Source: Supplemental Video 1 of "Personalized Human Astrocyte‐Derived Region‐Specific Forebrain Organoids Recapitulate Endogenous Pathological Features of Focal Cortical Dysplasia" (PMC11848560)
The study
The authors took astrocytes from surgically removed brain tissue of patients with focal cortical dysplasia type II (FCD II), a malformation that causes drug-resistant epilepsy, reprogrammed them into iPSCs, and grew dorsal (DFO) and ventral (VFO) forebrain organoids to compare with control organoids.

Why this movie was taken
It is part of the recording of spontaneous calcium activity at single-cell level in intact organoids at about 13-14 weeks. Left panel: DFO-C3, a control dorsal forebrain organoid (the main text does not say which control line is C3). Right panel: DFO-P5, from patient 5, a sporadic case without a defined mutation. Green is Fluo-4 AM, a calcium dye that gets brighter when calcium rises. Confocal microscope with resonant scanner; the methods give one frame every 3 s for 100 cycles (about 5 min). No clock or scale bar is visible in the frames seen.

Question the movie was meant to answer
What spontaneous calcium activity do the cells of a patient organoid and a control organoid show, and how is it arranged in space and time?

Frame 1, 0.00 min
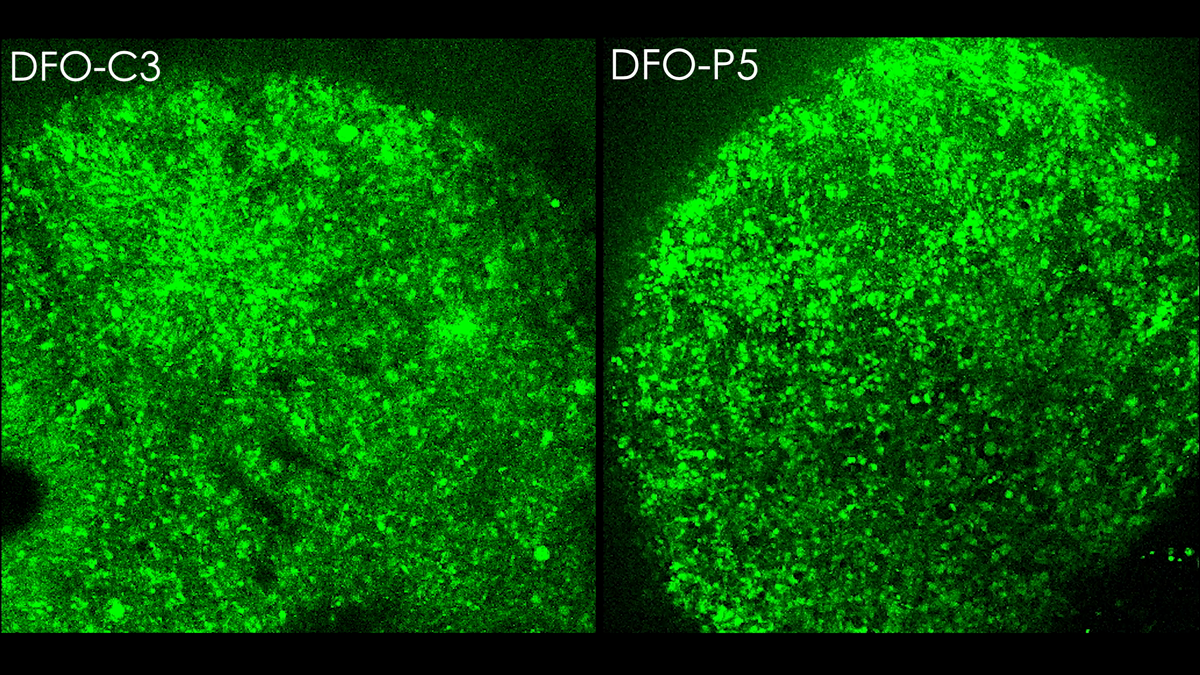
Each organoid is a self-organised piece of developing dorsal forebrain, expected at 13-14 weeks to hold radial glia-like progenitors, young glutamatergic neurons and some astrocytes. Neurons admit calcium through voltage-gated channels and glutamate receptors when they fire, whereas progenitors and astrocytes mostly release it from internal stores through IP3 receptors and can pass the signal on through gap junctions. Fluo-4 enters all of these cells, so a flash alone does not identify its source, and one frame every 3 s captures bursts and slow waves rather than single spikes. In FCD II, overactive mTOR signalling often disturbs neuronal growth and excitability, though P5 has no defined mutation. The recording asks whether patient cells fire alone, in local groups or together, compared with control cells.

At this moment both tissues hold dye throughout, which suggests many living, esterase-competent cells. P5 shows many discrete, rounded somata, brightest near the organoid's edge and dimmer deeper in, while C3 has a more diffuse, fibrous signal with a broad bright patch and one compact bright cluster. These differences could reflect resting calcium, dye loading, cell packing or focal depth. A single frame cannot show activity; only changes within the same cells will.

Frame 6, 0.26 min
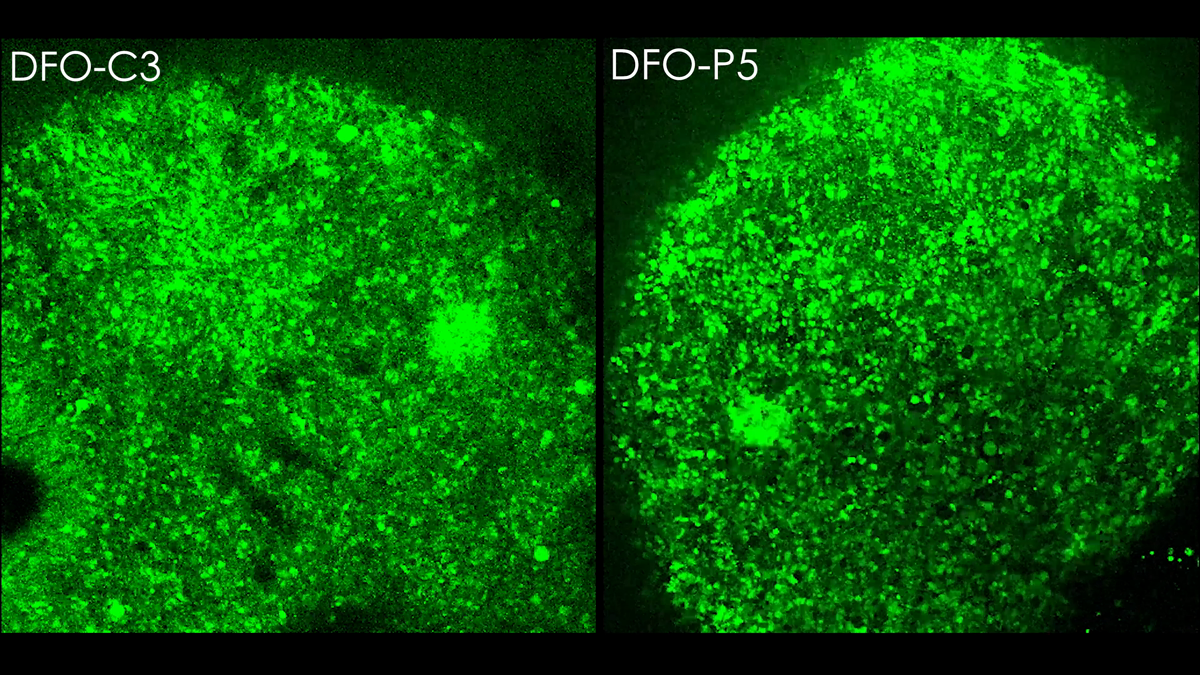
Both organoids produce local, multicellular calcium events, while most surrounding cells stay near their earlier level. In C3, the compact cluster flagged earlier was an event already starting, not a fixed feature of dye loading: it spreads outward into a rounded patch within about 3 s, nearly stops growing by 6 s, and remains high with only slight dimming at its edge by 15 s. In P5, a similar patch of probably tens of neighbouring cells appears well inside the organoid between one frame and the next, too fast to show where it began.

P5 is also active in smaller groups. One near the margin is slowly fading from the start, a few cells rise where the field cuts the tissue at about 0.15 min, and several cells near the margin opposite the large patch begin to rise as it appears.

A fast radial spread, a firm limit and a plateau lasting many seconds fit IP3-driven store release passed between progenitors or astrocytes through gap junctions or released ATP; radial glial waves are reported to need connexin 43, P2Y1 receptors and IP3-mediated release [PMC8706707]. Prolonged bursting in a local neuronal cluster, or ATP leaking from a damaged cell, could look alike. These first seconds show no patient-specific difference in kind.

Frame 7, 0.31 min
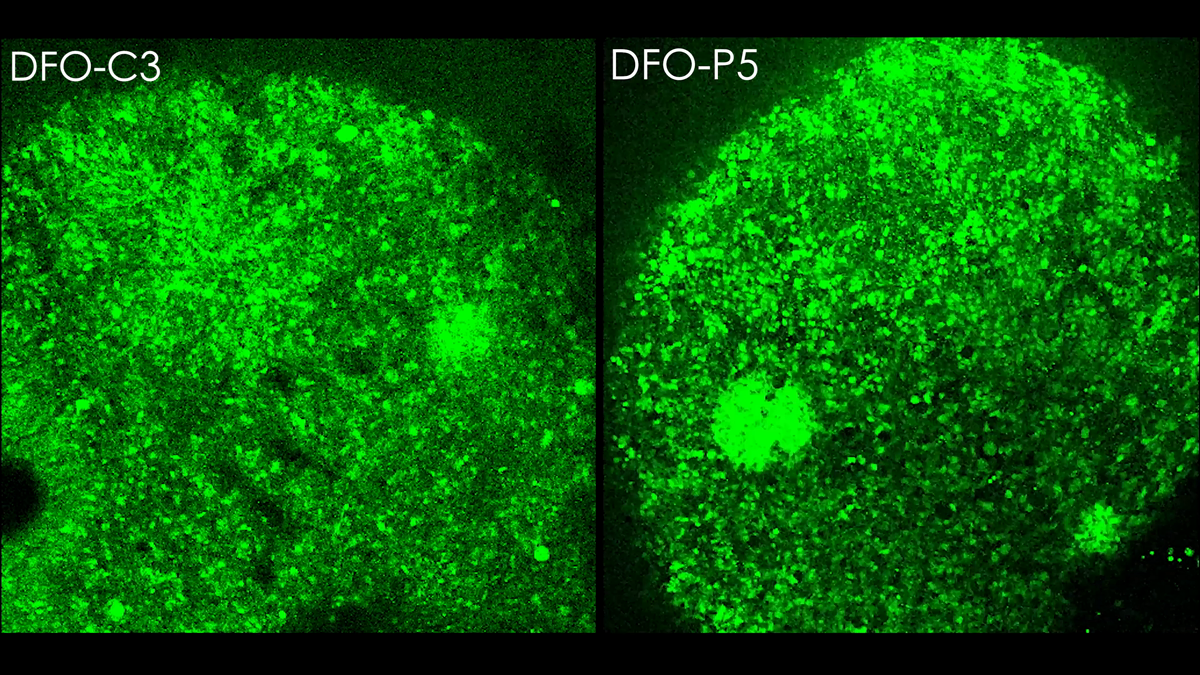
P5's calcium event is still recruiting neighbours, so its earlier size was a stage of growth and not its limit. In one 3 s step the active patch roughly triples in area, advancing two to three cell bodies outward on most sides while its centre stays high. If the somata are about 10 µm wide, that is several µm per second, close to gap-junction or ATP-mediated waves in glia (about 23 and 9 µm/s in cultured astrocytes [PMC5640625]) and slow for synaptic spread, though bursting neurons are not excluded. The signal fills the space between the rounded somata, so fine processes probably take part, though display saturation may exaggerate this. Dark notches mark cells that did not respond or lie outside the focal plane.

The small group at P5's opposite margin, only a few faintly raised cells one frame earlier, now fills into a compact patch. It began in the same 3 s step in which the large patch first appeared, with no raised calcium in the tissue between, which suggests an independent start. C3's patch does not grow and dims slightly, probably as its cells begin clearing calcium.

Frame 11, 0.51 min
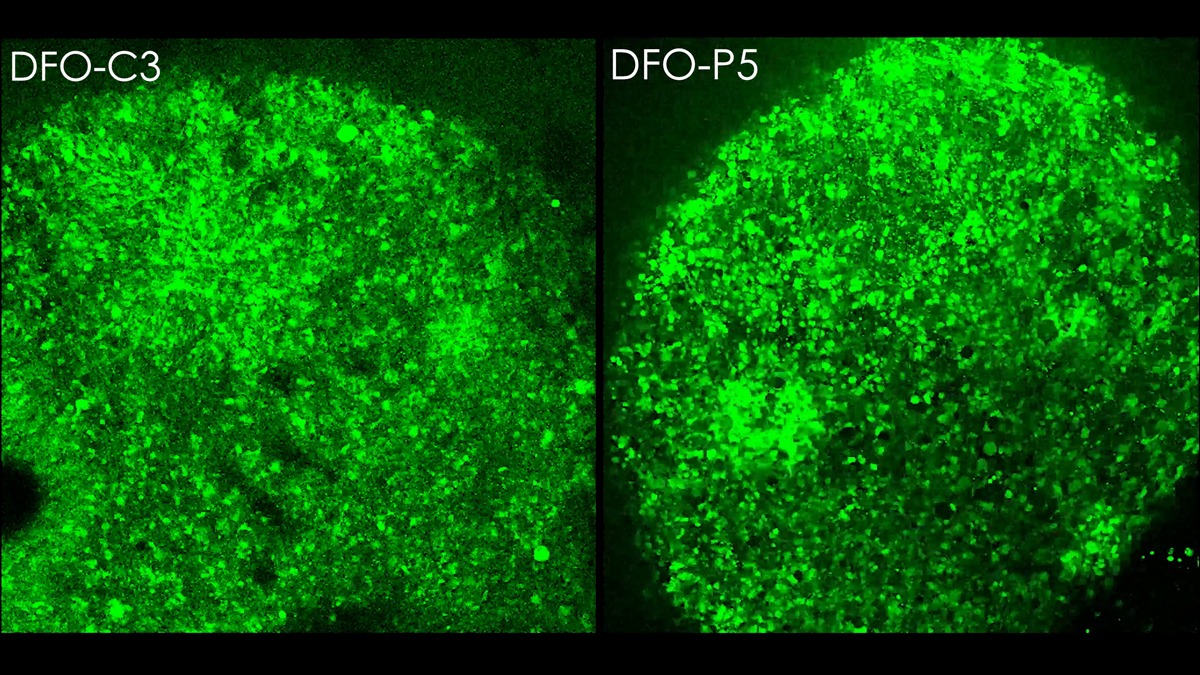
The calcium events now pass from recruitment into recovery, probably as SERCA and plasma-membrane pumps clear the ion and IP3 receptors inactivate. In P5, the large patch gains only a thin rim over the next 3-6 s, stops, then fades unevenly, with some cells and processes still high while their neighbours approach baseline. So its cells recover individually rather than switching off together. C3's patch fades more gradually towards its surroundings.

P5's marginal event behaves differently: activity extends along the tissue edge while its starting point dims, as in a short travelling wave. A third group ignites farther inside that side of the organoid within one 3 s step and stays high for at least 9 s. Its branched signal wraps around a rounded cell that does not respond, which hints at astrocytes or radial glia, though neuronal processes remain possible. Tissue between the three sites stays quiet, so they are probably separate starts; their close timing may be chance or a shared trigger.

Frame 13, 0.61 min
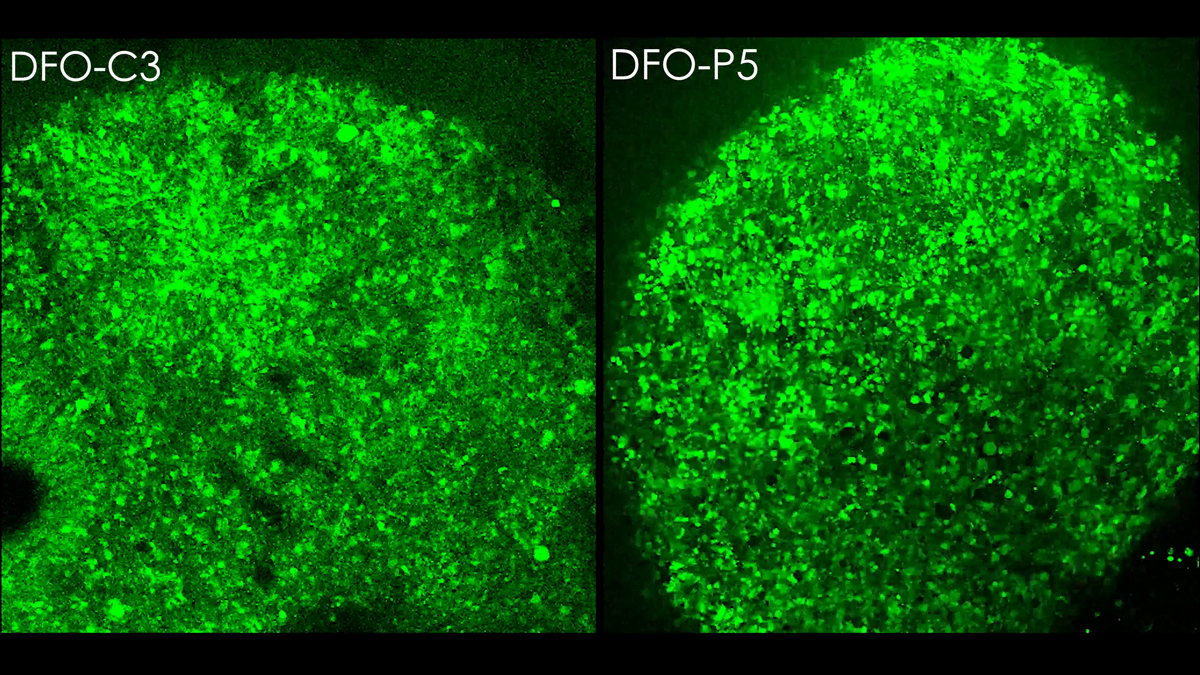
P5 starts another local calcium event while its earlier ones shut down. Most of the large patch drops sharply in one 3 s step, leaving a broken ring of active cells around a dimmer middle, then fades further. The very centre, recruited first, falls early, and the cells around it stay high longest. The outermost cells, recruited last, also fall early, so their rises are the shortest. A fixed response time in every cell would not give this pattern; IP3 or ATP that weakens with distance could explain the brief outer rises, and pump clearance the decline. The marginal and inner groups are also recovering.

The new patch, about four cell bodies across, appears within one step, nearer the organoid's outer edge and beyond the old patch's limit. The cells between them show no rise, so this is not simply the old wave advancing; a separate start or delayed ATP signalling could explain it. Its hazy signal between somata again suggests processes.

C3's patch falls to half its peak rise about 27 s after it was first seen, against about 18 s for P5's large patch, although both still keep some raised calcium. Single events cannot establish a disease difference.

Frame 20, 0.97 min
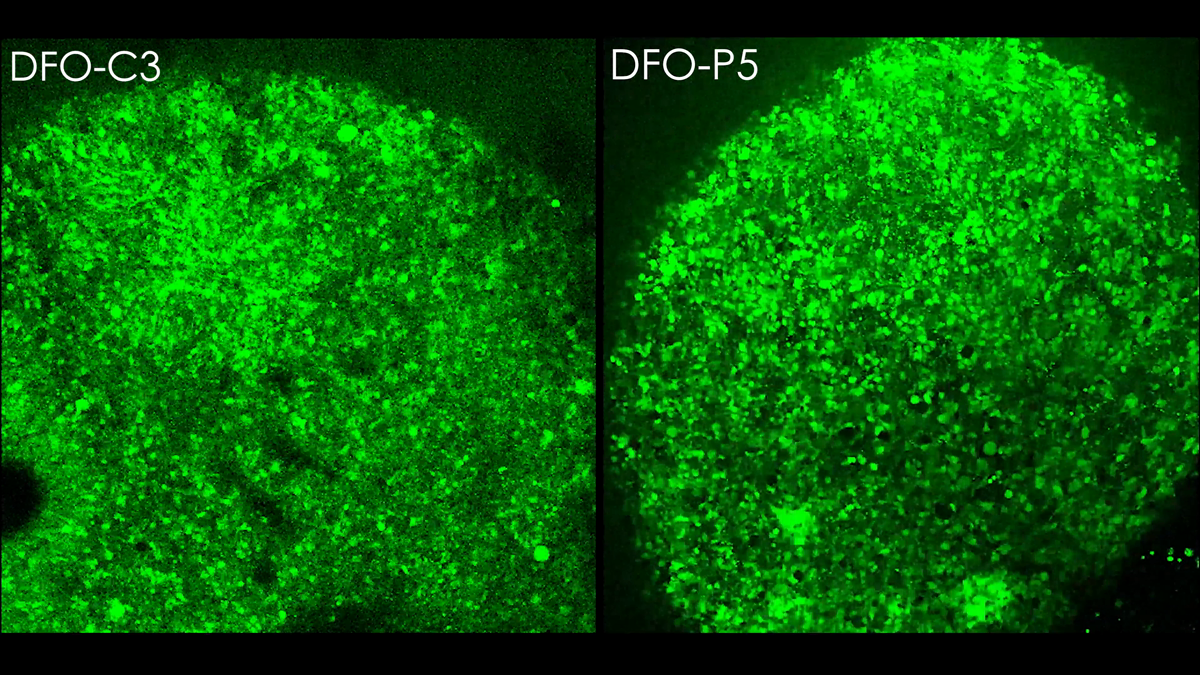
P5 keeps starting calcium events in fresh groups of cells, while those already active recover and do not fire again in this stretch. The patch that began at 0.61 min widens in one 3 s step, then loses about two-thirds of its rise over the next 18 s, repeating the fast-rise, slow-recovery pattern of IP3-driven release and pump clearance. Two groups then ignite several cells apart toward the far end of the imaged tissue: the smaller fills at once, while the larger shows its first cells in the same frame and fills 3 s later. Another group, on the side of the first large event, rises 3-6 s after them. As these fade, a patch rises on the other side near the field edge, and a few cells deeper in begin an event that expands within 3 s.

These groups are close in time but separated by quieter tissue, so ATP or out-of-focus processes could link them; independent starts remain possible. The field edge cuts off some of their extent.

C3 shows no clear new event. Its broad, fan-like bright region stays steady, so it probably reflects dye loading or radial tissue architecture rather than activity.

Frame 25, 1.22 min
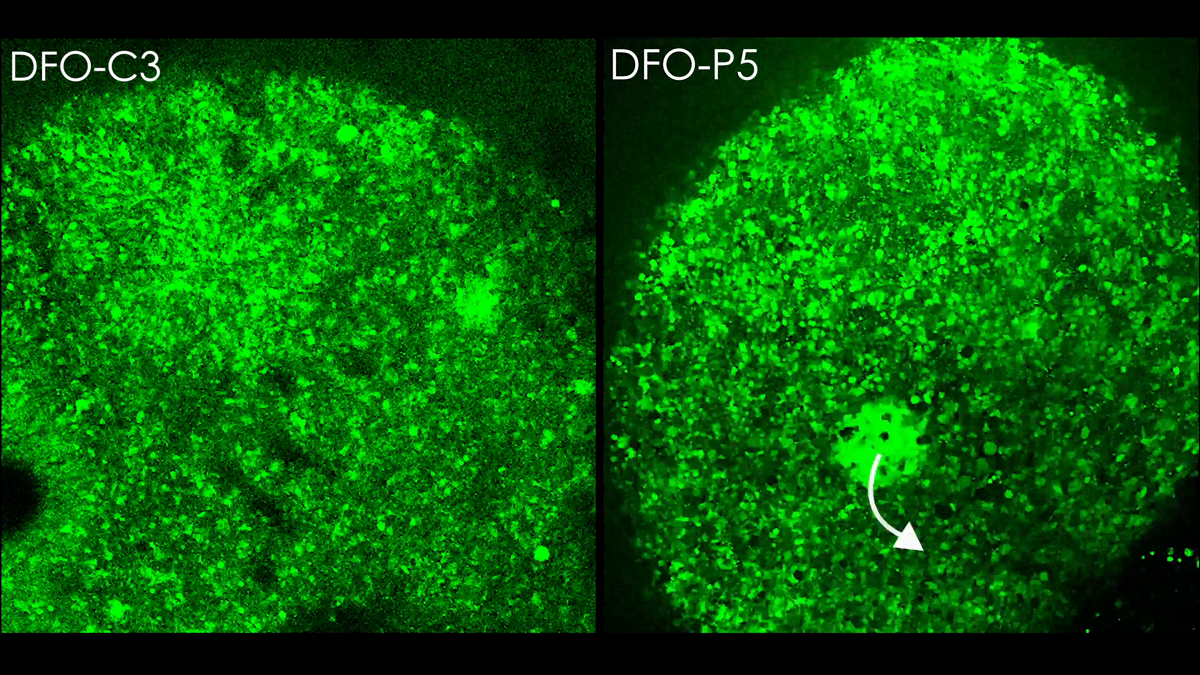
P5 starts its clearest spreading calcium event so far, and this time its origin is visible. A few cells or processes light up around a round, dark profile, and within 3 s the signal fills a patch roughly ten cell bodies wide. The front advances about three cell bodies, or around 10 µm/s if somata are about 10 µm wide, close to the roughly 9 µm/s of the ATP-driven part of astrocyte waves in culture and slower than their gap-junction part [PMC5640625]. The profile was dark beforehand, so it is probably an unloaded cell or small gap; ATP leaking from a dying cell there is possible but untested. The authors' arrow implies onward travel, which has not yet happened.

The two older groups were fading without reaching this site, so a fresh start is likely. A compact group nearer P5's opposite margin also rises.

C3 fires again near its side margin: a few cells rise one frame ahead, then a compact patch fills. About two-thirds of it lies in the tissue that took part in C3's first event some 70 s earlier. Control cells therefore also generate events repeatedly, and their stores had recovered enough to respond again.

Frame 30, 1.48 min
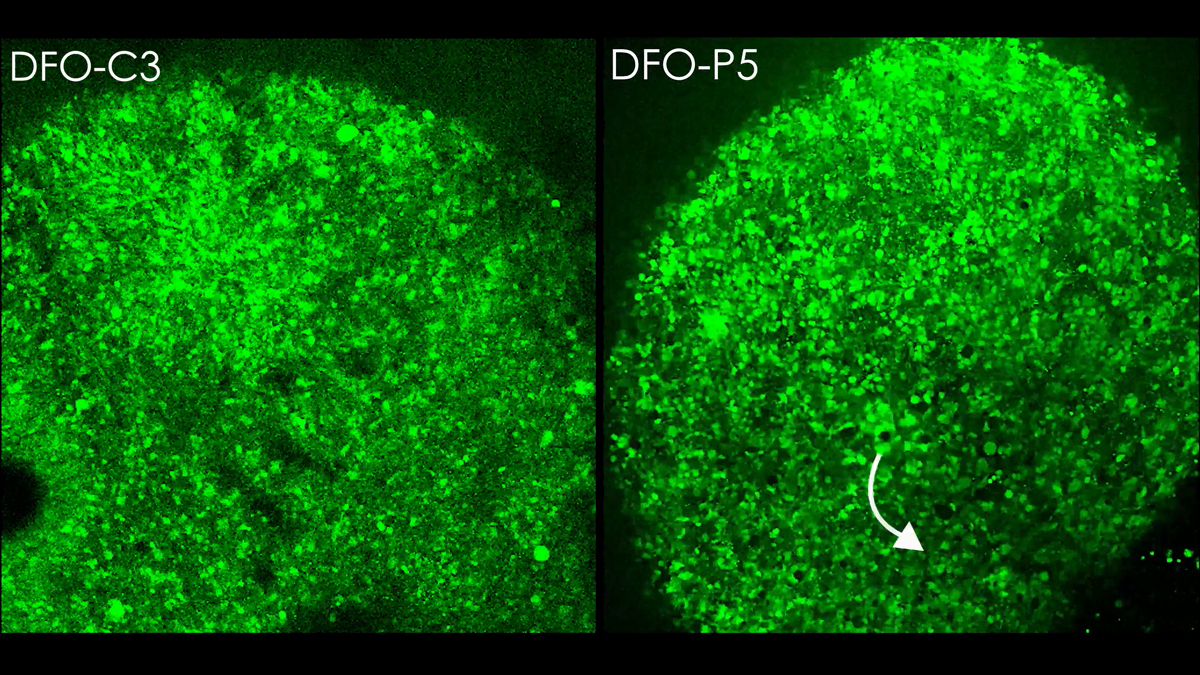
P5's spreading event stops locally and recovers across its whole width at nearly the same time. Its patch gains only a thin rim in 3 s, then loses about two-thirds of its rise over the next 12 s, with the cells around the dark profile and scattered others lingering. Because outer cells join later but fall with the rest, their rises are shorter, about 10-13 s against some 18 s at the centre, though display saturation blurs the peak. The earlier large patch also had its briefest rises at the rim. A signal such as IP3 or ATP that weakens with distance from its source could explain this. No wave has followed the arrow's path so far, but a few cells several bodies beyond its tip begin to rise in the last 3 s.

As this patch fades, a compact group on the side of P5's first large event ignites within one step and stays high for at least 6 s without spreading. The intervening tissue stays quiet, which favours a separate start.

C3's patch holds for one frame, then falls, with about a third of its rise left after 12-15 s. That is faster than its first event, so slow recovery is not a fixed property of control tissue. A small, faint group on C3's opposite side also rises for roughly 10 s.

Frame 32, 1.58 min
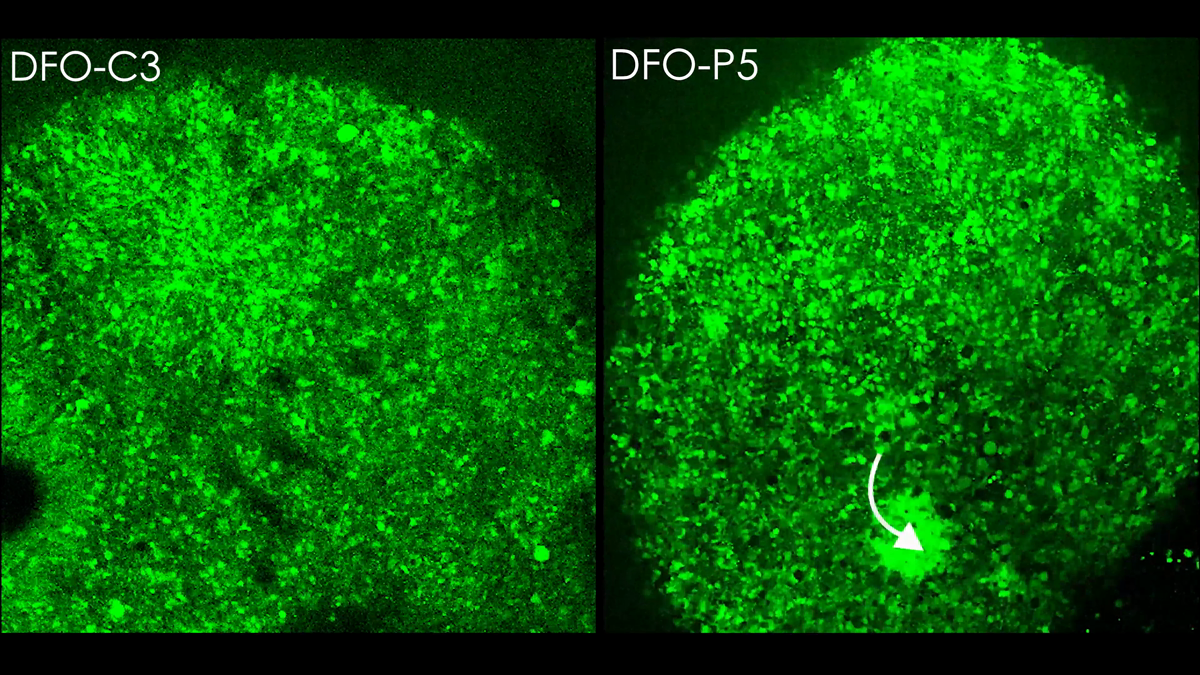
P5's cells at the end of the arrow's path now ignite, about 20 s after the patch at its start. A few cells beside the arrow's tip rise first, and within the next 3 s raised calcium fills a ragged patch about eight cell bodies wide, including the space between somata, so processes probably take part again. The arrowhead hides part of the patch and perhaps more of its origin.

The cells between the two sites show no travelling front, and the first patch had already stopped and largely recovered, so the arrow seems to mark a succession of sites rather than a continuous wave. ATP diffusing that far in 20 s is plausible, as ATP-driven responses in cultured astrocytes reach some 200 µm in about that time [PMC5640625], although there the cells on the way respond too. Relay through out-of-focus processes or an independent start also remains possible. The small group several bodies beyond the arrow tip, already rising 3 s before the first cells at the tip, stays raised, so activation did not simply follow the arrow in order.

P5's compact group near the opposite margin shrinks as it recovers, and a few cells rise in another part of the organoid. C3 starts no clear new event.

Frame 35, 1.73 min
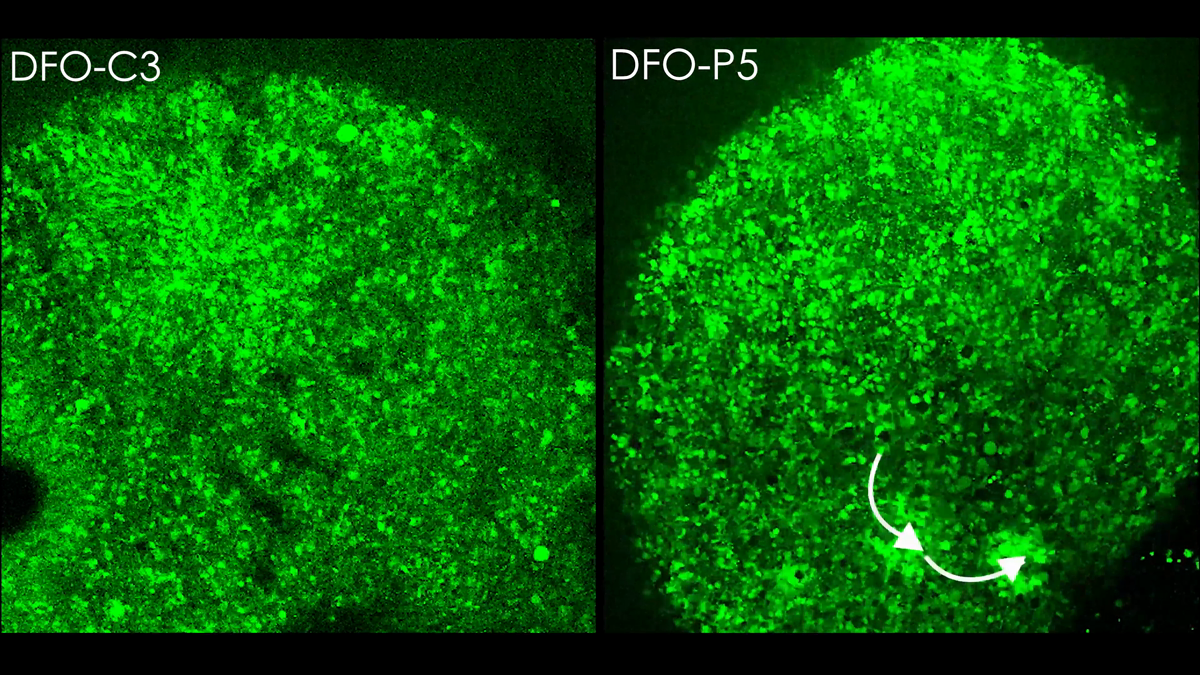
P5's cells add another link to the succession of calcium events, but the order weakens a simple relay. The few raised cells beyond the first arrow's tip lie at the edge of the next patch: within 3 s it fills about six cell bodies' width, then changes little in size. Because those cells rose before any cell at the arrow's tip, the large patch did not trigger their first rise, although ATP or contact through out-of-focus processes could have helped the later recruitment. The tissue between them shows no advancing front, so the second arrow again seems to link separate sites.

The large patch gains only a thin rim, then loses roughly 40% of its raised calcium within 6 s and breaks into scattered active cells, probably as pumps clear the ion. On its other side, a small group now rises around another round, dark profile, as in the earlier event. This repeat makes such profiles, perhaps dying or unloaded cells, more interesting as starting sites, but two cases could be chance. C3 starts no clear event.

